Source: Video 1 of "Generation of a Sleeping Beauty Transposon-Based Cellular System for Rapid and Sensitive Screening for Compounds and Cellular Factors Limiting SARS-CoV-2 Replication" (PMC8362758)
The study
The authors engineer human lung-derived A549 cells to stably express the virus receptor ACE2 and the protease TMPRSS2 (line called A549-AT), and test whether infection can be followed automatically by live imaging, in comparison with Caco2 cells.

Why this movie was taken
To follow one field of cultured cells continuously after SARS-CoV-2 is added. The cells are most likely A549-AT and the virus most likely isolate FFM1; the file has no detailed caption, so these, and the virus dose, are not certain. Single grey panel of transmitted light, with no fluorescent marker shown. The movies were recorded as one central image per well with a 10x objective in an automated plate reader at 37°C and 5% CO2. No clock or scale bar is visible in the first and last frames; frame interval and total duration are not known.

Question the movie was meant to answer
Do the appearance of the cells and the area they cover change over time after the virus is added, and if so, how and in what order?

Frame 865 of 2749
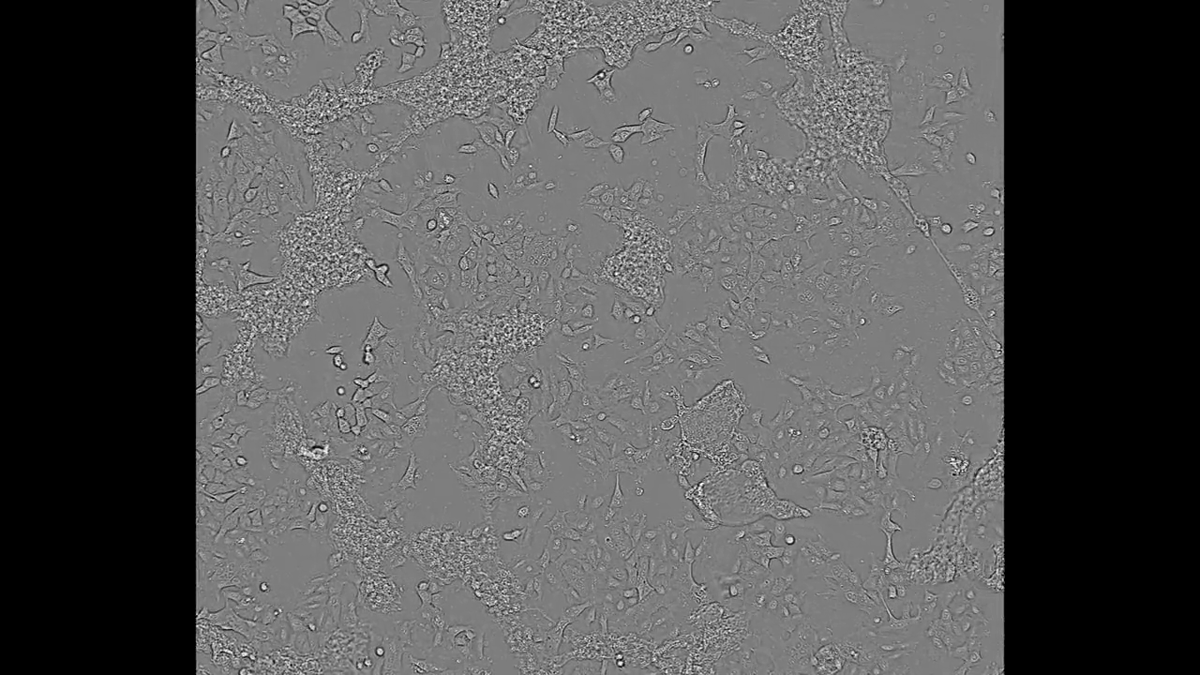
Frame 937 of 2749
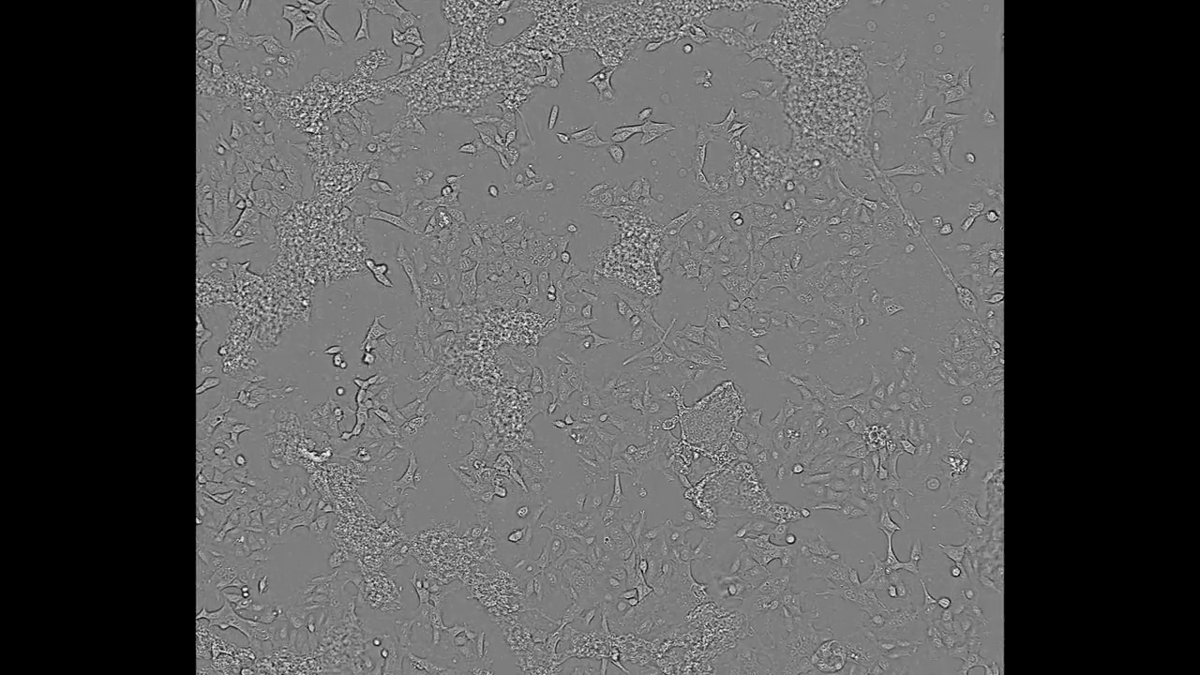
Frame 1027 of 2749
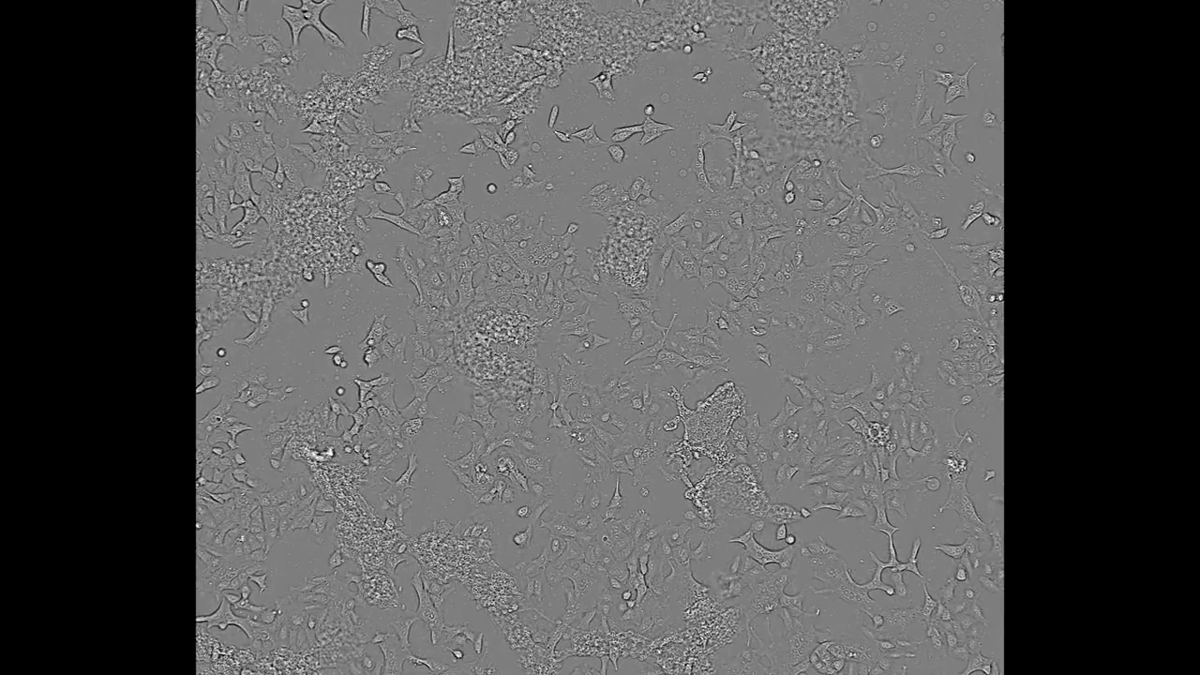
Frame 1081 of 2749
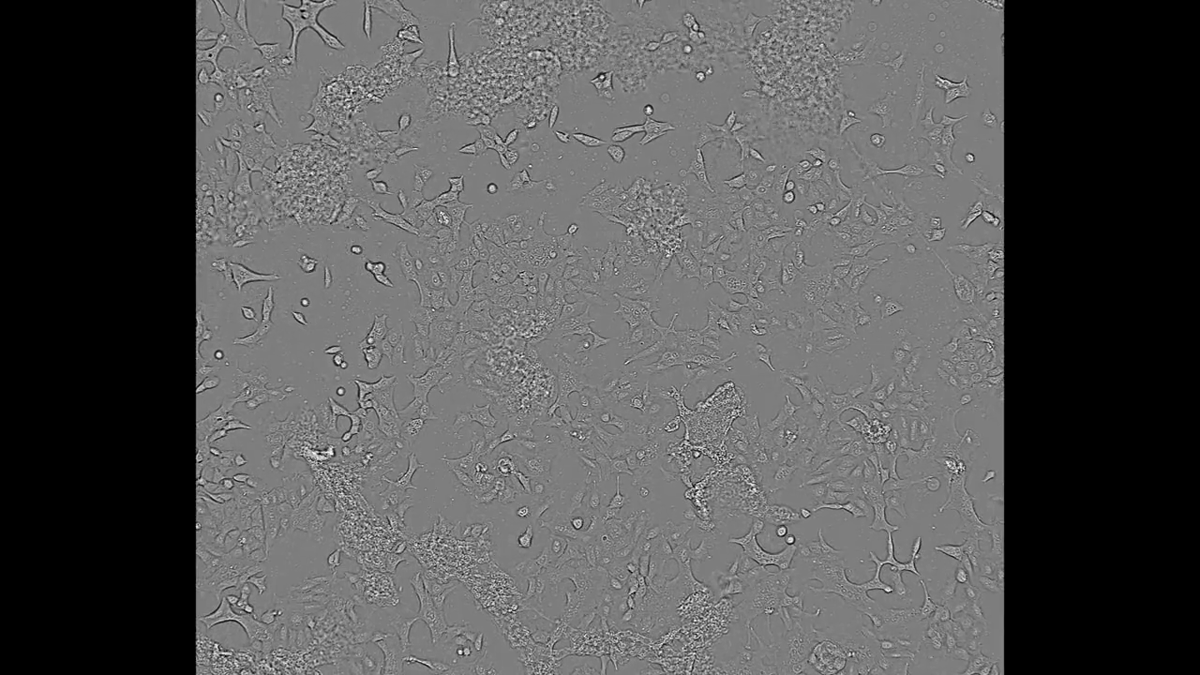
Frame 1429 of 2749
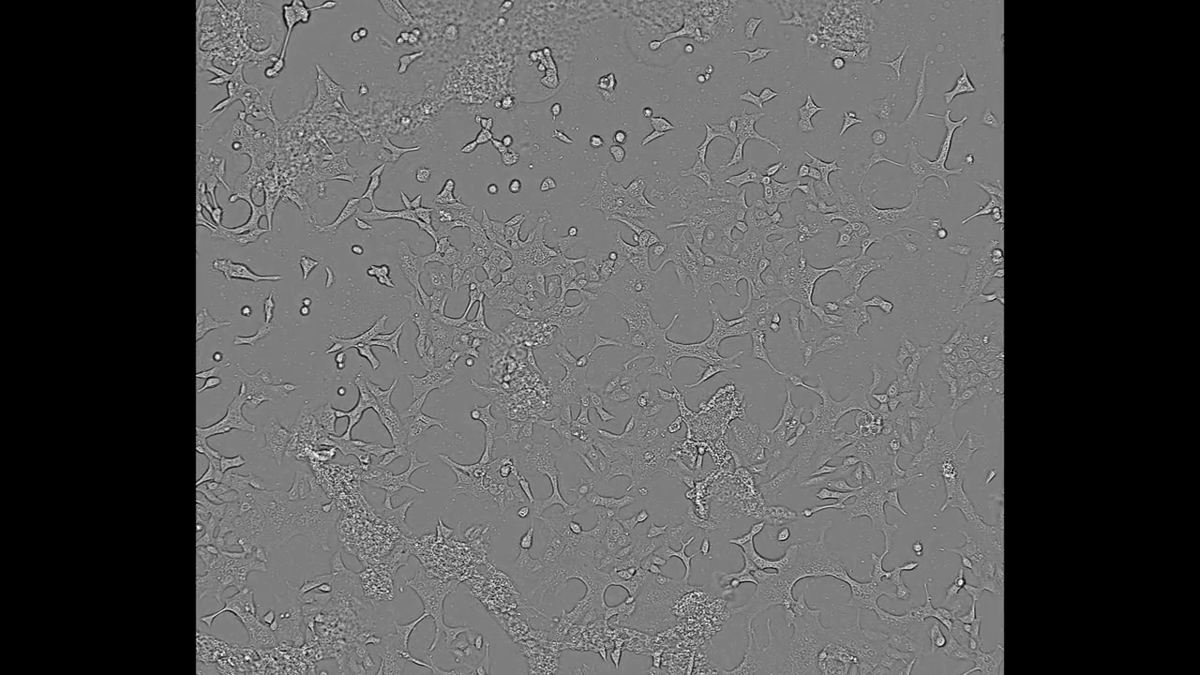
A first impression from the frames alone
The two waves appear to end differently: granular flat remains first, smooth balls and balloons later. Seen: most first-wave bodies become coarse and granular and either lift as haze or stay as flat remains. Several second-wave bodies become sharply rimmed balls, then pale balloons with granular contents on one side. Inference: death route may differ, or the same route may look different because small detached bodies can round and inflate while large anchored ones leak. The background does not predict a change of ending with time.

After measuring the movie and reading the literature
Some late fused cells balloon; early ones granulate
In one film of lung-derived cells infected with SARS-CoV-2, 6 of 10 late giant-cell bodies that were followed blew out a clear balloon, whereas the 2 early compact bodies followed to their end faded into granular remains, too few to prove that early and late giant cells die differently.

The comparison the claim needs, an unbiased count of balloons in each wave, failed: the ring finder could not separate balloons from ordinary outlines. No death marker and no uninfected movie exist. What follows is a comparison of hand-chosen bodies in one field.

The layer fuses into a network of giant cells, then the cells left behind fuse again. First-round cords turn coarse, lose their dark edge around frames 786-861, and blur or remain as flat granular patches. Of four compact first-round bodies none ballooned, but only two were followed to an end; two fused with larger masses first.

Of ten second-round bodies followed, six made a clear balloon, one was only beginning at the last frame, and three did not. Three of the ten came from one torn sheet. The clearest contracts, blebs, rounds, then pushes out blisters that become one sphere with contents at one pole; its outlined area grows 1.6-fold and its clear fraction rises from 0.03 to 0.43. A neighbour grows 1.4-fold, unevenly. With 6/10 against 0/2 the difference is not demonstrated (p about 0.23; about 0.07 if all four early bodies are counted).

Evidence against a clean split: one single cell ballooned by frame 641; late bodies also ended as a granular patch, a lasting vacuolated ball and knobbly blebs; the segmented rim measure did not separate the waves; the small early ball's fixed-disc smooth fraction rose late, although no balloon is visible; the early T-shaped mass lifts out of focus; and Video_2 shows granular endings without large balloons, with less time after fusion and unstated cell line.

The order of blebbing then ballooning suggests apoptosis-like death passing into lysis. This is inference. It fits spike-made syncytia that bubble and rupture through caspase-9, caspase-3 and gasdermin E (the nearest paper opened), and cells that balloon with gasdermin E but mostly only bleb without it. Ballooning syncytia are therefore expected; only the early-late contrast would be new, and it is not established.

Attachment, culture age and my choice of bodies could each explain the contrast: late bodies tear free on cleared plastic, while no early body was shown fully free. I put a real difference in death route at about 0.2.

The source paper describes syncytia and lysis and plots confluency and roughness, not two endings. The next test is a blind census in several fields with a permeability dye and caspase-3/7 reporter, matched for size and attachment.

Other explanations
1. Same route, different geometry or attachment, about 0.4. FOR: late sheets lie on cleared plastic, tear free and round before swelling; first-wave cords are embedded in a layer. AGAINST: 0 of 2 compact first-wave bodies followed to an end ballooned; Video_2 isolated bodies stayed granular; some late balloons arose on bodies touching cord remains or held by processes. None of the first-wave bodies was shown fully free before turning granular, so attachment is not matched.
2. Late culture state (used medium, energy loss, dead-cell products), about 0.3. FOR: late single cells and small bodies also show rings. AGAINST: 3 of 10 late bodies do not swell; one cell swelled at 641.
3. Survivors with lower receptor/protease level or later infection die differently, about 0.2. Fits late fusion; not measured.
4. Selection of bodies: I chose late bodies partly because they had visible balloons, so 6 of 10 is not a rate. About 0.3 that a blind census would remove the contrast.
5. Imaging artefact, <0.05: balloon outlines grow and keep contents at one pole.
These overlap; they need not sum to 1.

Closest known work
Nearest, opened: PMC8384103. Same: SARS-CoV-2 spike/ACE2 syncytia, A549-ACE2 included, form membrane bubbles and rupture; caspase-9/3/GSDME dependence shown in HeLa. Differs: no live virus and no early-versus-late comparison. What would be left as new is only that contrast within one infected culture, and it is not established here.
Opened by keyword: PMC5216131. Same: blebbing then ballooning, also after VSV infection, mostly lost without DFNA5/GSDME. Differs: 293T cells and macrophages, no syncytia.
Not opened, title/opening only: PMC12697764 (secondary necrosis can occur without GSDME), PMC6288192 (GSDME does not limit apoptotic disassembly in Jurkat/THP-1); PMC10825138 (necroptosis not a driver in mice).
Six searches, plus one on ballooning, found no paper contrasting first and later syncytia; titles and abstracts only.

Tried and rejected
Whole-field ring finder rejected: 344 hits at frame 2746 but 886 at frame 701, mostly cell outlines and granules, so no balloon count over time exists. Tracking and ring scores in checks used coordinates off by a display scale (2 instead of 1.875) for several targets, or lost them; discarded and redone in checks. Ring-score onsets in a check are not used as timings because baselines were high and rings shifted. The fixed-disc values for two first-wave bodies are confounded: one body moved away (smooth fraction to 0.86) and the small ball shrank under other cells (0.25-0.33); they are reported, not relied on. A second suspected early balloon (frames 601-901) was a static halo and dropped. Frame differences: near-still opening frames, then continuous change; the a check printout is cut before the balloon frames and a check shows only parts of the series, so no full splice check was printed. Time per frame unknown.

